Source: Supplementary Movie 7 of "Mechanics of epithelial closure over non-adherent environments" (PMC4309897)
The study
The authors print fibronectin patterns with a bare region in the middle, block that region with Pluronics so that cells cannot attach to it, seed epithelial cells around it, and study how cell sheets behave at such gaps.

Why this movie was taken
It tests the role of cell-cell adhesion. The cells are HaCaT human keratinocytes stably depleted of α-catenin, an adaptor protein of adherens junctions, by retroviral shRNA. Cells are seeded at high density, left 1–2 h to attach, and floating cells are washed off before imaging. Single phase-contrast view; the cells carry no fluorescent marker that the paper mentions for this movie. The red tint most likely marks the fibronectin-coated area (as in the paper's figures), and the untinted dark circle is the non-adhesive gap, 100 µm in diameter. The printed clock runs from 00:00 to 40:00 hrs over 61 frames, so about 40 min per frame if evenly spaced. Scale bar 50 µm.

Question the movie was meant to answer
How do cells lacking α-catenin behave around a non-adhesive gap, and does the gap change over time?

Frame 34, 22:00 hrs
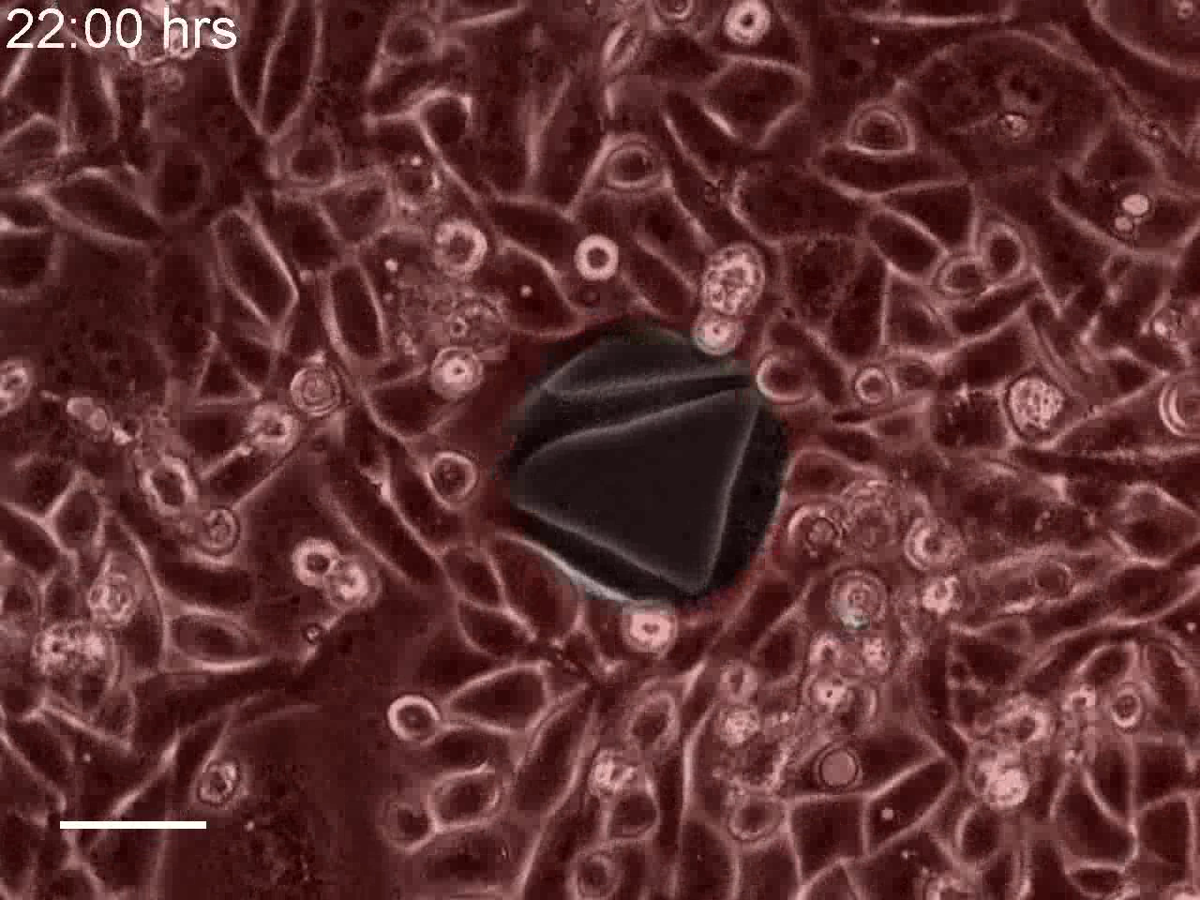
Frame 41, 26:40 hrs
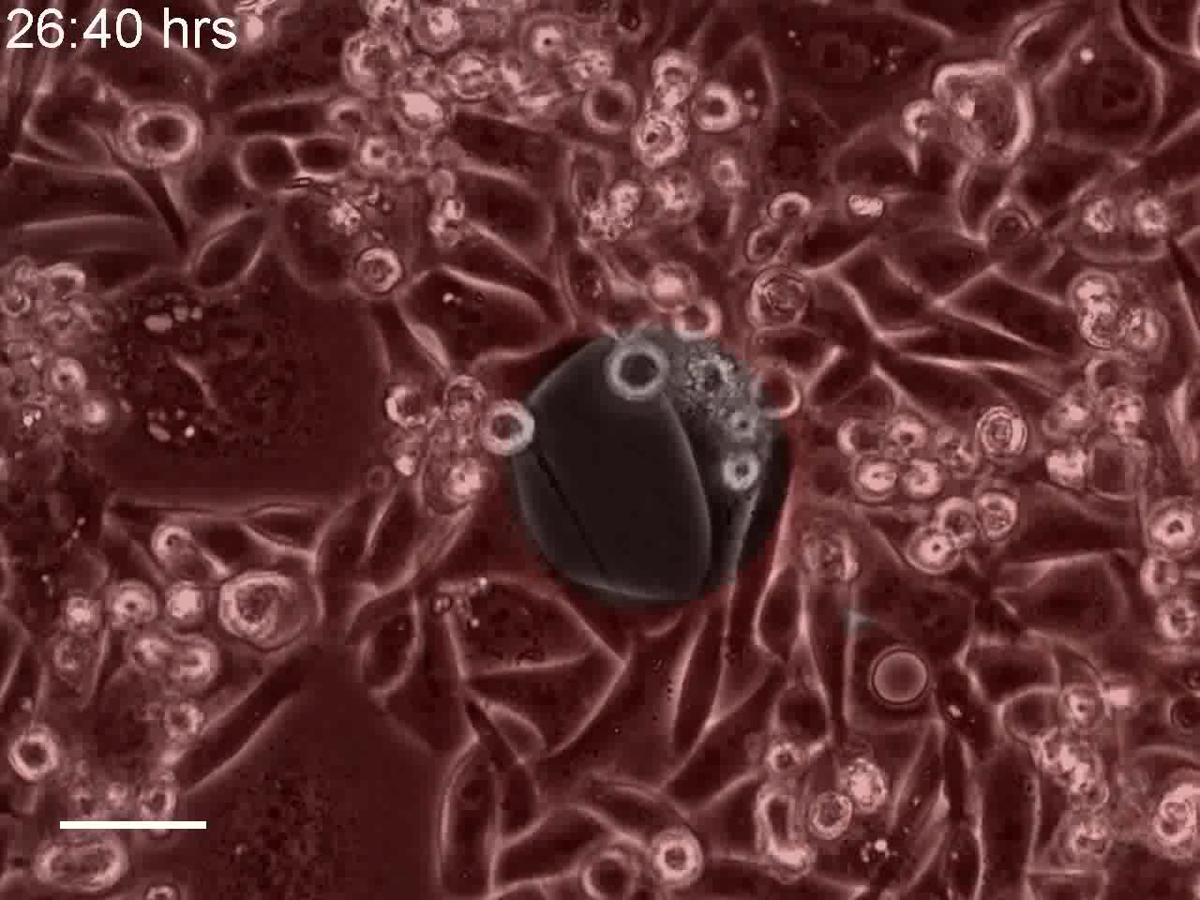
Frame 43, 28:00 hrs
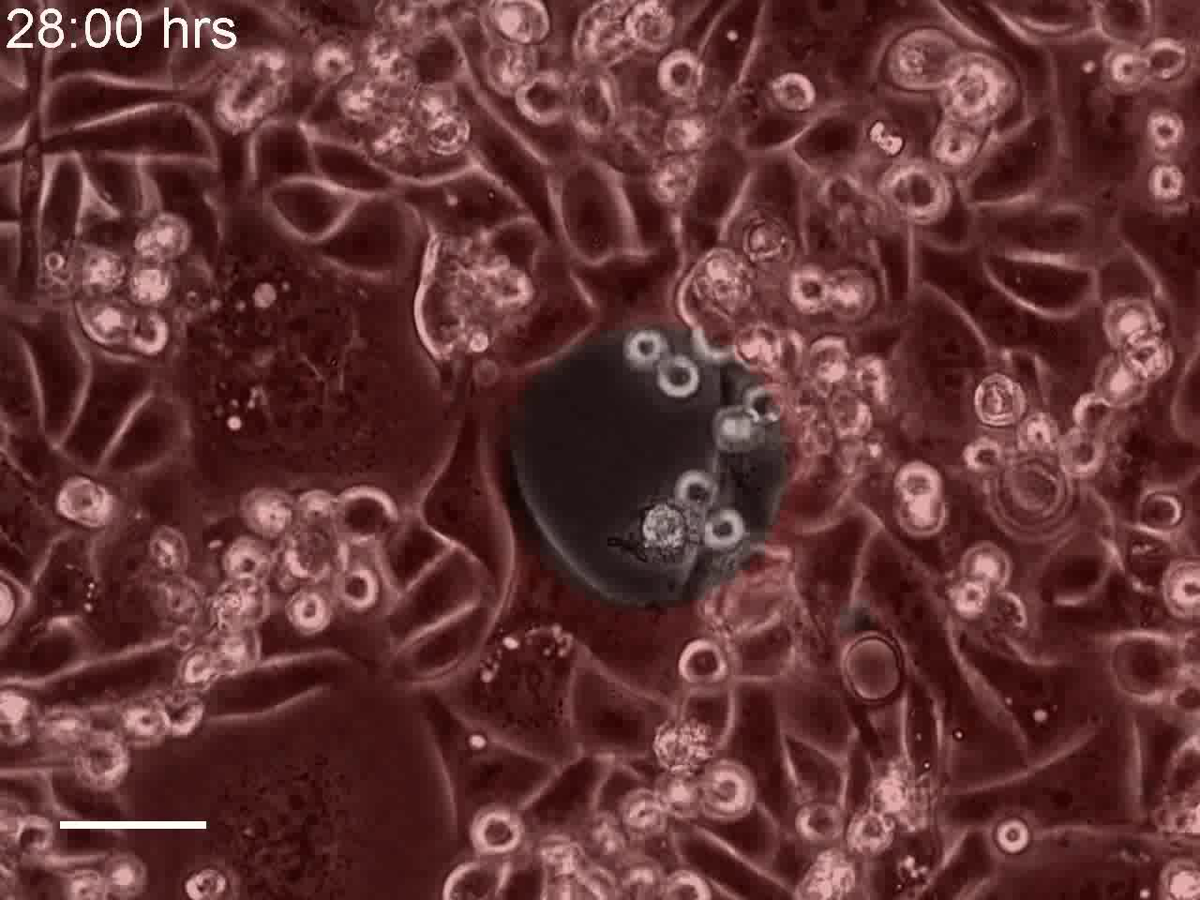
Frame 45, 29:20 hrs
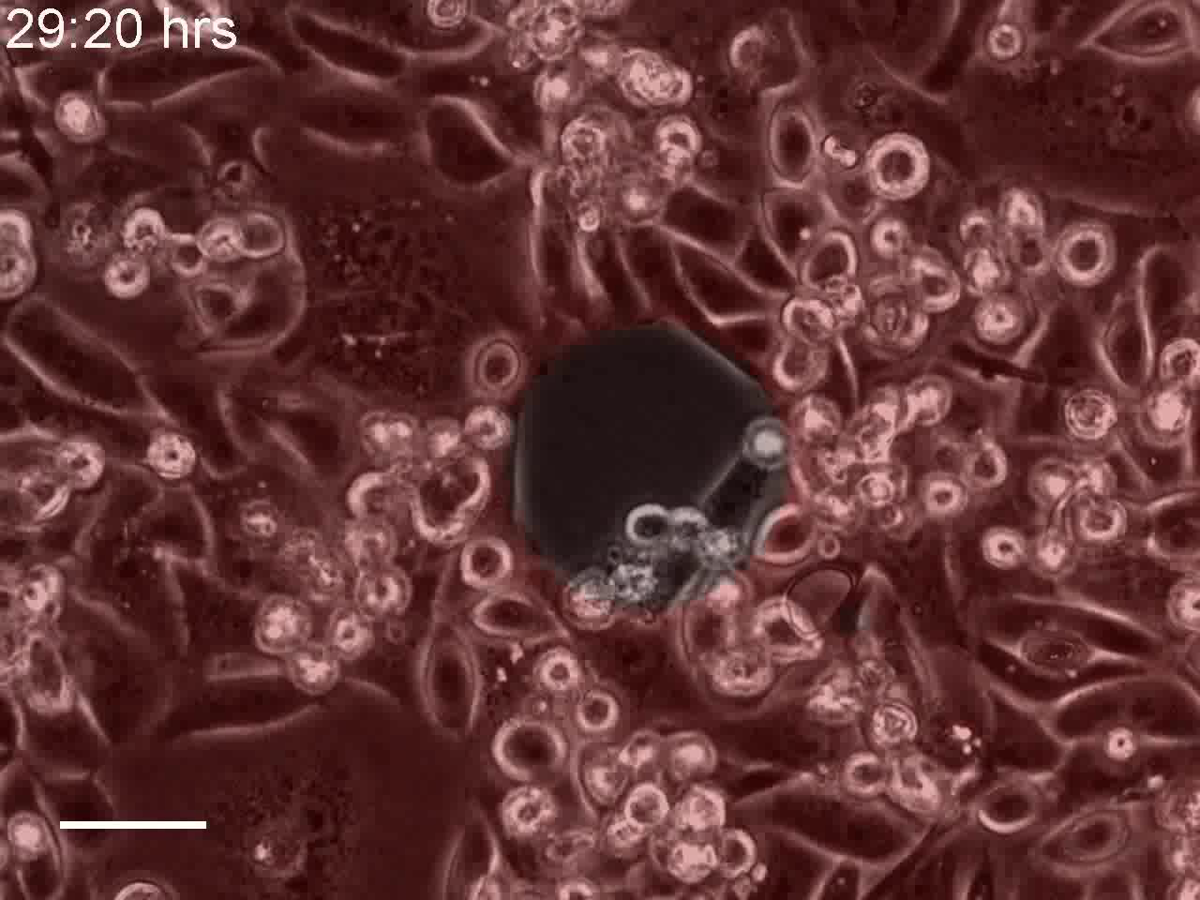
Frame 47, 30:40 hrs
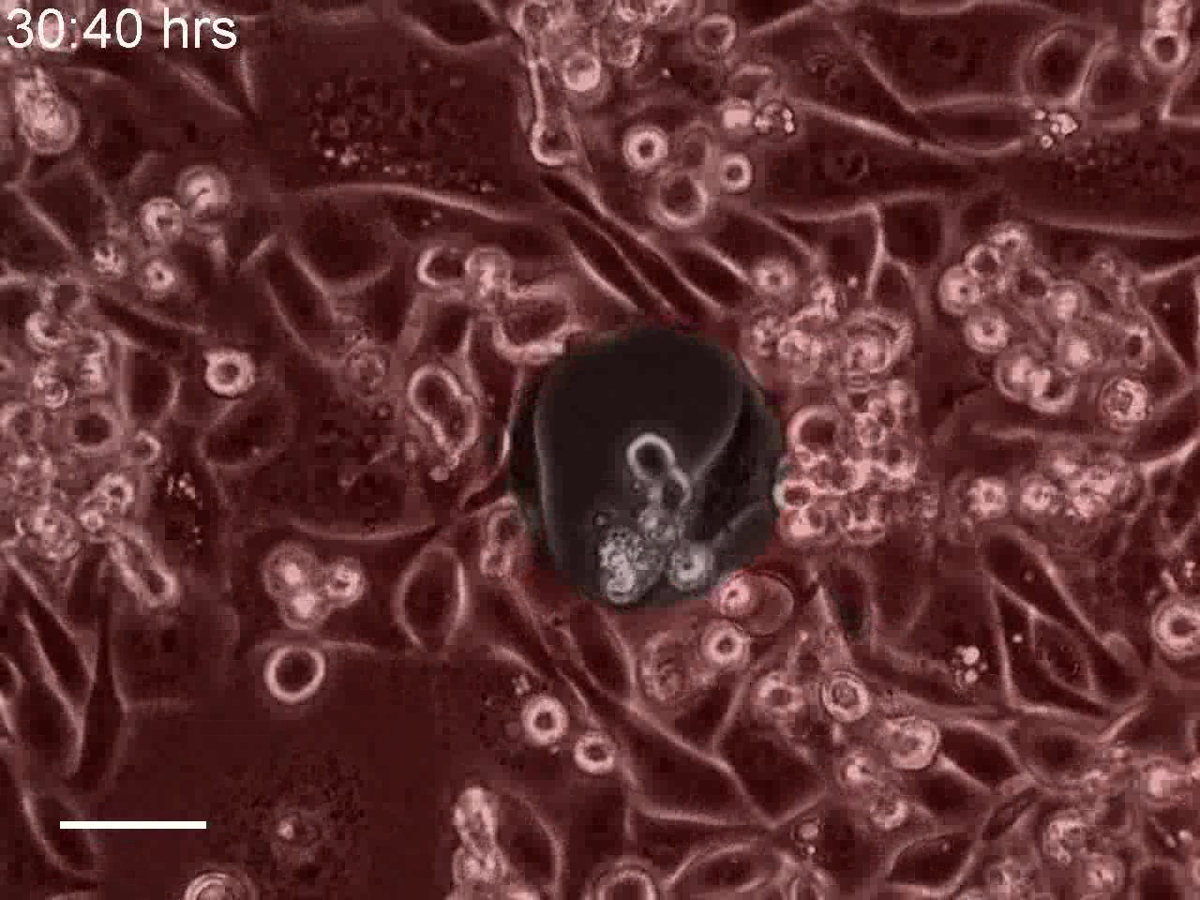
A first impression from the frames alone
A bisected oval appears in a giant flat cell and leaves only a short line behind: possible failed cytokinesis or a cell-in-cell event. Seen: at 26:00 the middle of the giant cell holds a sharply outlined oval, roughly 25 µm across, split by a straight bright line, with bright granules above and below it. At 26:40 the oval outline is gone. A short curved line about 20 µm long remains near the middle, and granule clusters lie on either side of it. A fainter line remains at 27:20, and only weak linear texture is seen at 28:00. The line does not visibly grow into a border dividing the giant cell. Established knowledge: when a cleavage furrow regresses, the cell becomes binucleate and polyploid, and engulfed cells can divide or die inside a host. Inference: this may be a division that failed to separate the giant cell, which would offer a direct route to the giant cells seen here. It could also be a small cell dividing on or inside the giant cell, a septated vacuole, or two vacuoles pressed together. The notes do not mention it.

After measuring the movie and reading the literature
A small cell seems to divide within a giant
In one event, what looks like a normal-sized cell lying over, under or inside a giant flat skin cell rounds up, is split by a wall and flattens again, so the giant cell itself is probably not the one failing to divide.

The decisive tests, chromatin and membrane labels with depth and shorter intervals, cannot be run on this movie, and everything below rests on one event in one of four giant-cell regions followed.

The first reader saw an oval split by a line inside a giant flat cell and wondered whether the giant was failing to divide. The oval is real. At 24:40 two faint arcs face each other in the giant's granular centre. At 25:20 there is a thin ring, 19 by 23 um, rim brightness 75 against 31-35 on either side. At 26:00 a bright septum crosses it and the rim reaches 92. The same fit on five neighbouring frames never exceeds 49. Then only a line remains, with traces until about 30:00.

An ordinary division elsewhere in the paper's movies looks alike. In the desmoplakin-knockdown movie one monolayer cell rounds to 25 by 23 um, cleaves, becomes a thin-rimmed septate oval and fades as its daughters flatten. That is one cell of three followed; another showed a plate-like band without a clean septum, and a third ringed cell was not seen to divide. So a ring alone proves nothing, but the full order of shapes is suggestive. Loss of the outline is also seen in that ordinary division, so it is not by itself evidence of furrow regression.

The ring has ordinary mitotic size, the giant is 75-85 um wide, and the giant never rounds. A separate small cell over, under or within the giant is my best explanation, at about 70%. Small cells overlap another giant too, without a septate oval.

Evidence against: granules shift from mostly one side (4:13 above to below) to both sides (6:9, 7:8, 6:8), which failed division of the giant could also explain. Dark-spot persistence in the giant is noisy. No metaphase plate is resolved, and neither the small cell's arrival nor its daughters' departure was followed. Failed cytokinesis of the giant is therefore unlikely but not excluded. A vacuole is unlikely: two vacuole-like bodies here have bright interiors and double rims and last many frames.

The source text passages, Fig. 4a (0 and 40 h only) and the supplement do not show the event. Division of an inner cell within a host is already described in the entosis literature, as is mitosis-linked cell-in-cell formation in adherent cells. What is left is one unusual setting, of low interest.

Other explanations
1. Division of the giant itself with failed cytokinesis (about 12%). For: granules go from one side to both sides, and one giant remains afterwards. Against: ring of ordinary mitotic size in a cell 75-85 um wide; lamella never rounds; the septum ends at the ring, not at the giant's edge; dark spots persist, weakly measured.
2. True cell-in-cell with inner-cell division (about 12%; this is one geometry of the best explanation, not an addition to it). For: outline lies fully within the giant. Against: no refractile vacuolar gap or crescent nucleus seen; frame 38 looks like a spread cell; no z information.
3. Vacuole, septated or paired (about 8%). Against: two vacuole-like bodies here have bright interiors (53-72 against 34) and double rims, and last at least 7 frames each.
4. Two abutting nuclei or a nuclear outline (about 8%). Against: visible for 2-3 frames only; rim far brighter than nuclear detail in the giant.
5. Compression or splice artefact (<2%). Against: coherent over several frames and moves with the giant.

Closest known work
Nearest: PMC7563411 (passages read), entosis review: inner entotic cells can divide within the host or escape, and entosis can disturb host cytokinesis. Same: a cell dividing within another's outline. Differs: confirmed enclosure and other cell types; enclosure is not shown here.
PMC5505699 (passages read): in adherent Cdc42-depleted 16HBE cells the inner cell enters its host during or just after mitosis. Differs: perturbation, 3D proof, and entry comes with mitosis, whereas here the outline lies within the giant before rounding.
PMC7063569 (passages read): MCF10A division under stiff gels; confinement by gel, not by a cell.
PMC5630373 (word search within; title and abstract): alpha-catenin-knockdown HaCaT hyperproliferation; no passage on giant or multinucleate cells.
PMC4309897 (source): same movie, event not found.
Left as new: only the setting, one apparent small-cell division within the outline of a giant alpha-catenin-depleted HaCaT cell.

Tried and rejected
Template search for septate discs in four movies: not specific to a septum. Dark-spot counts as a test of the giant's nuclei: noisy, contaminated by the rim. Granule counts on each side: shift is present, ownership unknown, frame 40 contaminated by the rim. Ellipse fits at Movie 8 frames 49-50 locked on to one daughter. Automatic scale-bar reading worked in the main movie (146 px) and failed in the others; Movie 8 sizes assume the same scale, which agrees by eye on the contact sheets (about 143 px). Search of other giants for a second septate oval: none seen. Tracing the small cell's entry or the daughters' exit: not possible at this interval.

